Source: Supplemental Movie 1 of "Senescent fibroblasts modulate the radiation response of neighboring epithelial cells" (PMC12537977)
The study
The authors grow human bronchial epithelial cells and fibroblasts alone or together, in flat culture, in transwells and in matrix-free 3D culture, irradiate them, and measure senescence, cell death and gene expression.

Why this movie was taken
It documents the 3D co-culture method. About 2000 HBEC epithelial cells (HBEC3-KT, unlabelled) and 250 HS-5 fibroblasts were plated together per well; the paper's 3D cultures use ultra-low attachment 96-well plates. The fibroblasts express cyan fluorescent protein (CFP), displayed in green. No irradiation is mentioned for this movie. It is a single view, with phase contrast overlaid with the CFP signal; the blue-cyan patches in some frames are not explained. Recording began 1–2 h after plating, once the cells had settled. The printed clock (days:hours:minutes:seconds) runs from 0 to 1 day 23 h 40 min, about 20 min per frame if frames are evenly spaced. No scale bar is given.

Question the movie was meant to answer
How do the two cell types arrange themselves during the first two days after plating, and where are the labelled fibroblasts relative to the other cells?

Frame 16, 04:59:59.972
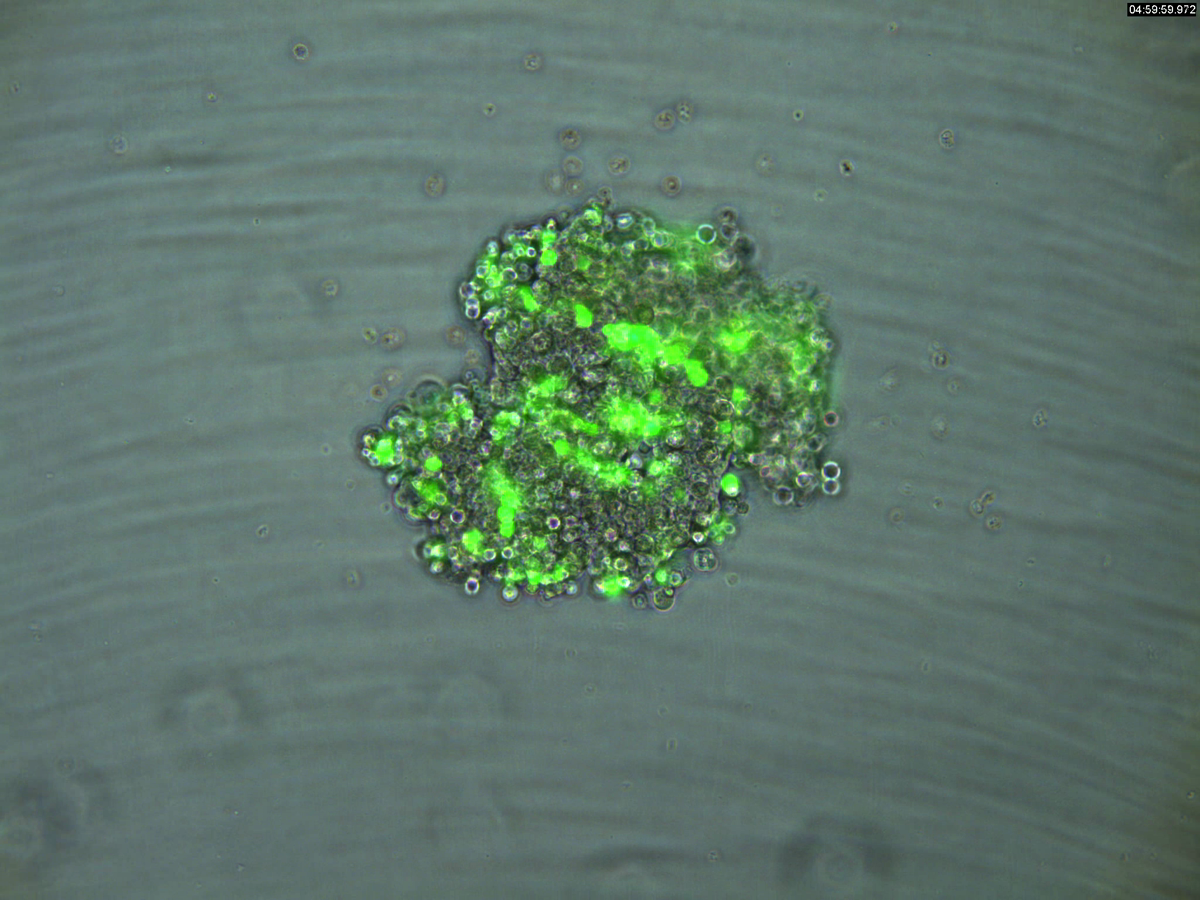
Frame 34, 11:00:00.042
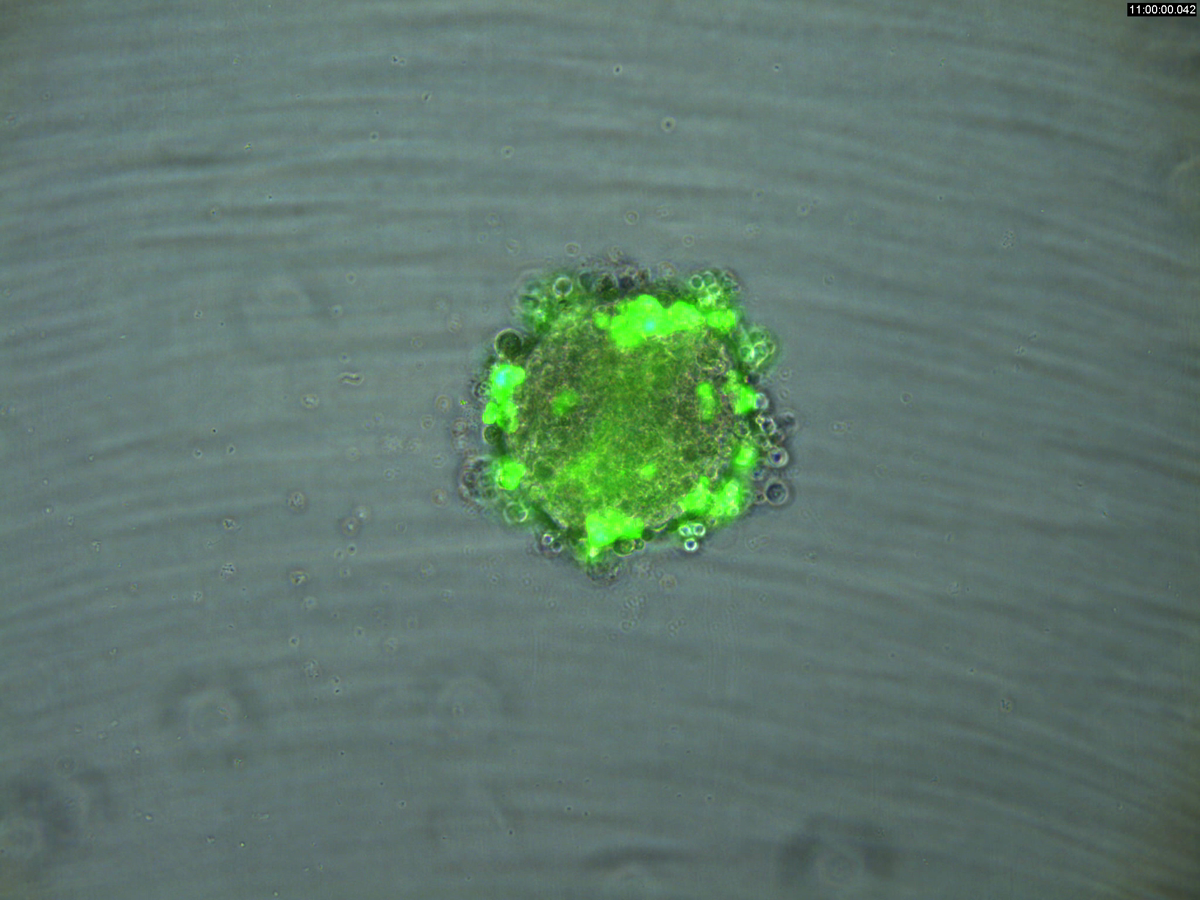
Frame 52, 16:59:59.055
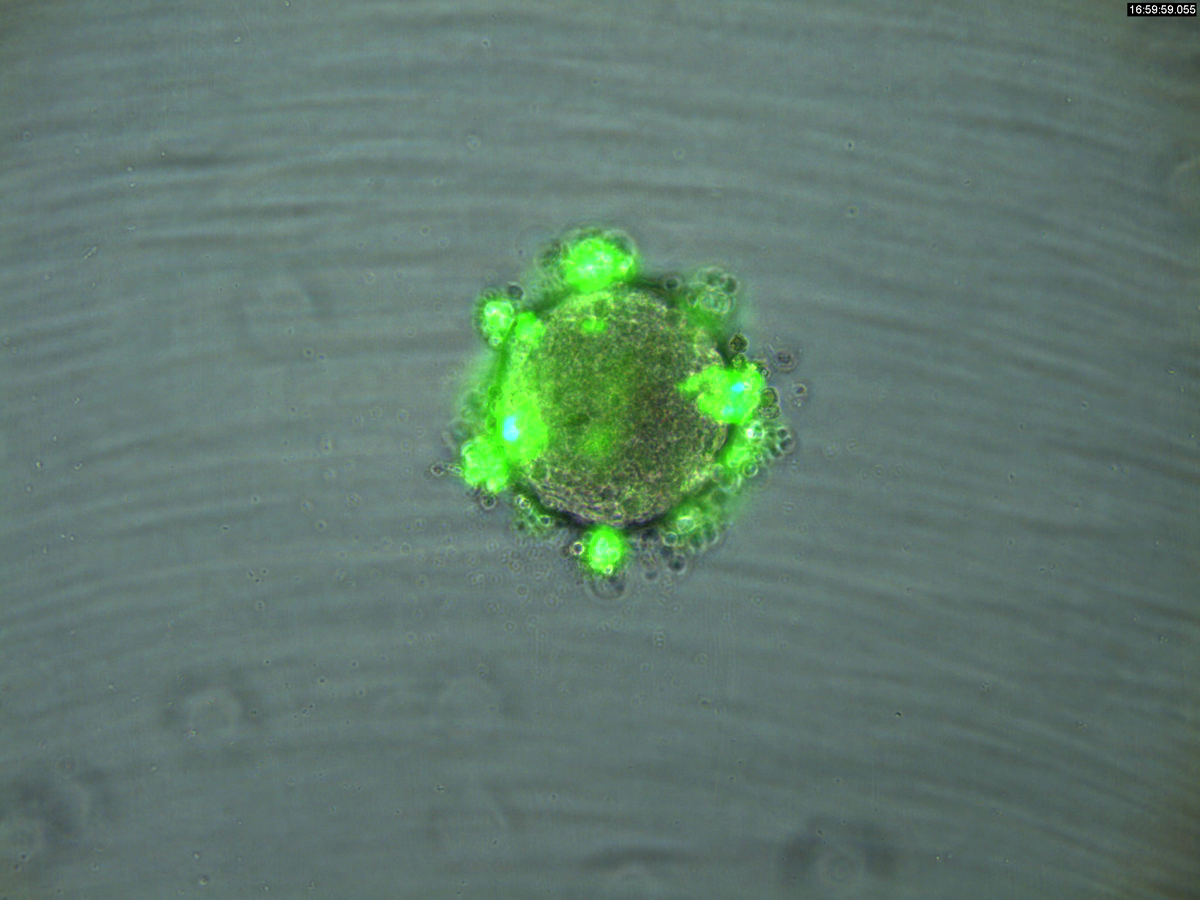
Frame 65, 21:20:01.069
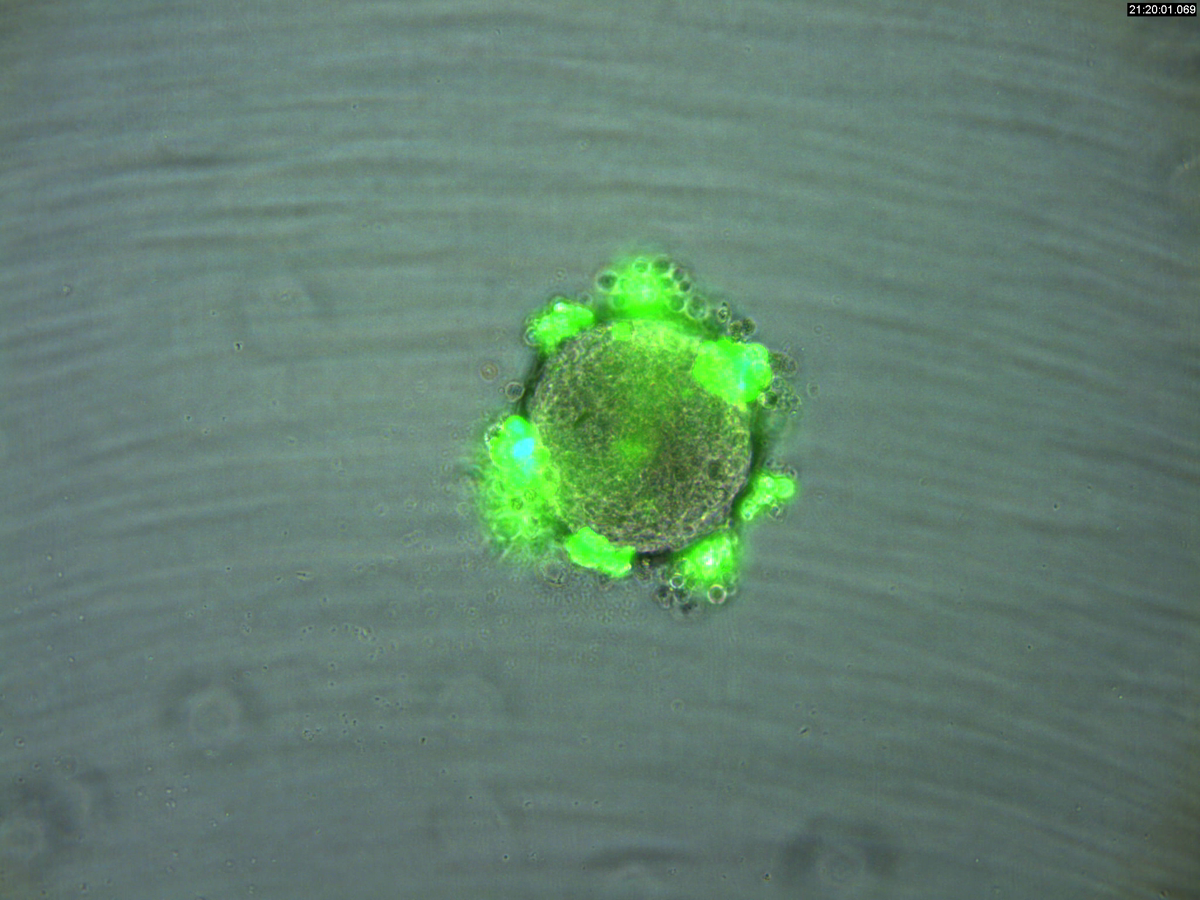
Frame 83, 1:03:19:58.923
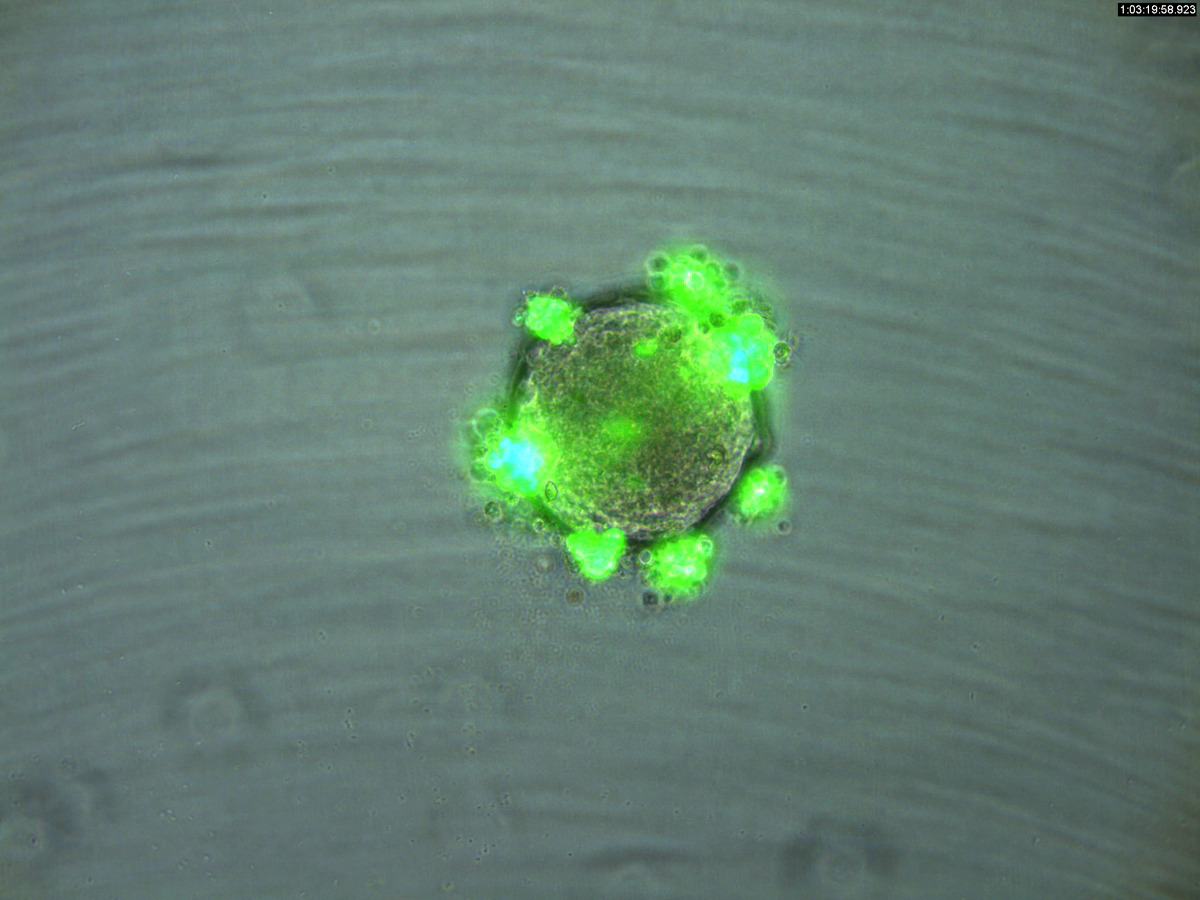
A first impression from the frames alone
Fibroblasts lie as flattened arcs on the core before rounding into separate beads, like a film dewetting. Seen: at frame 41 the large upper clump and a lower-right strip lie smoothly along the core as curved arcs. By frames 50-62 the CFP cells are mostly in protruding knobs, several on narrow contacts. Inference: fibroblast-epithelium adhesion may at first permit spreading, then weaken relative to fibroblast cohesion and tension, perhaps as the epithelial surface matures or polarises. The notes report beading but treat weak adhesion as fixed; a timed change in wetting would be a different mechanism.

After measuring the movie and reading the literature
Fibroblast clumps fuse into arcs, then round up
Strips of fibroblasts on the epithelial ball do pull into rounder knobs, but they do so at several different times, often after neighbouring clumps join and while the ball turns, so the movie shows no single moment at which fibroblasts lose their grip on the epithelium.

The tests that would settle the cause (contact angle over time, 3D imaging, adhesion or polarity markers) cannot be run on this movie. What follows concerns shape and timing in one spheroid, with one fusion event from Movie 2.

The first reader saw fibroblasts as smooth arcs at about 13 h and as knobs a few hours later. The shapes are there in both named bodies (2 of 2). The upper body falls from an aspect ratio of 3.7 at frame 35 to 1.2 at frame 52, and the lower-right strip from about 3.7 to 1.25 between frames 43 and 47 (images).

The idea of a film that lets go at a set time does not hold. At frames 29-32 the main upper clump is compact, beside a separate group; at frame 33 they are one long object, at four of four thresholds and with area conserved (by eye). The lower-right strip is also built from pieces that meet at frames 33-38. No continuous fibroblast rim is seen from frame 26.

Rounding is also staggered. The upper body had already gone from strip to clump between frames 16 and 27, and the bottom body rounds between 33 and 36. The named arcs follow, and a left-side arc appears at 53-55. The upper body lengthens again to 1.9 at frame 60.

Some results cut against a simple 'clumps, then fusion' story. The upper body began as a strip, the piece it joined was itself irregular, and the bottom body rounds without a new fusion in those frames. Elongated patches do therefore retract. That needs cohesion, but does not show whether adhesion changes. The left arc is several overlapping objects and its origin is unresolved.

Rolling contributes. Between frames 44 and 54 the upper body moves about 70 degrees round the rim and other clumps appear or blur. I could not measure the roll. Rolling does not explain the join at frame 33, or the fall in aspect ratio to 2.1 by frame 44. In Movie 2, two knobs join and round from 2.6 to 1.0 between frames 150 and 200, so fusion and rounding occur in this system (1 of 1 event measured).

The paper shows the end state but not these dynamics. Unconfined segregation, and withdrawal of spread fibroblasts into a cluster on a cancer-cell ball in a dewetting-like process, were reported in PMC10869726. I judge this an ordinary variant: cohesive clumps joining and rounding on a rolling core.

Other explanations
1) Timed loss of fibroblast-epithelium adhesion (dewetting). For: arcs precede knobs in both named regions, and the upper and bottom bodies were elongated before they were compact. Local retraction resembling dewetting is thus not excluded. Against: four rounding episodes in three bodies end at different times (about frames 27, 36, 47, 52), elongation recurs at 53-60, and separate CFP bands rather than a continuous rim are present from frame 26. Supplemental Fig. S7 shows broad fibroblast crescents on epithelium in control spheroids much later. No marker of adhesion or polarity. About 6%.
2) Rolling alone. For: the upper body moves from about -60 to +11 degrees round the rim between frames 44 and 54, top and left clumps appear, lower-right clumps blur, and AR rises to 1.89 as the body moves back at frame 60. Against: AR already falls from 3.68 to 2.07 between frames 35 and 44 while its rim angle stays at about -55 to -80 degrees, and rolling does not explain the joining at frame 33. About 12% alone; very likely a contributor.
3) Threshold, display or saturation artefact. For: saturation rises, masks break at 145. Against: arcs and joining are visible by eye and the joining holds at 4 of 4 thresholds. Below 3%.
4) Growth filling in knobs. For: growth over days in Movie 2. Against: hours, and falling area, in Movie 1. Below 3%.

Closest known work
PMC10869726 (opened, passages read) is the nearest. Unconfined fibroblasts and cancer cells segregate and fibroblasts do not envelop the cancer spheroid; once spread under confinement, they regroup within 10 h of release into a cluster attached to the spheroid, which the authors call a dewetting-like process. Same: cohesive fibroblasts withdrawing to a clump on an epithelial-type ball over hours. Differs: mouse fibroblasts with colon cancer cells, alginate capsules, and dewetting triggered by release of confinement; here there is no confinement, no full film, and several clumps.
PMC7387529 (opened): fusion of spheroids, including mesenchymal, compared with liquid drops. Same: fusion as cohesive tissue. Differs: no epithelial core.
PMC13684131 (opened): high cohesion of fibroblasts and placement in tumour spheroids. Differs: core or mixed placement on simultaneous mixing, not outer knobs.
PMC7787963 (not opened, search abstract): fibroblast aggregation in low-attachment culture.
Left as new: only this cell pair and staggered fusion-rounding on an unconfined bronchial core, an ordinary variant.

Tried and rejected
Texture tracking on the core to measure roll: failed, correlations mostly 0.2-0.4. Circle fit for contact length and angle: jitters, used only for coarse angle-time maps. Threshold 145: fragments the clumps. Upper-body tracking after frame 70: jumps between touching clumps, discarded. All-clump AR as a sign of a synchronous change: area-weighted 2.3 (frame 26), 1.60 (30), 2.59 (36), 1.57 (52), 2.22 (54), 1.35 (64); no single transition, but few objects per frame and a downward tendency late. My first statement that the arcs were preceded simply by compact clumps was narrowed after earlier frames showed a strip at 16-21. My first statement that no dewetting paper exists was wrong.

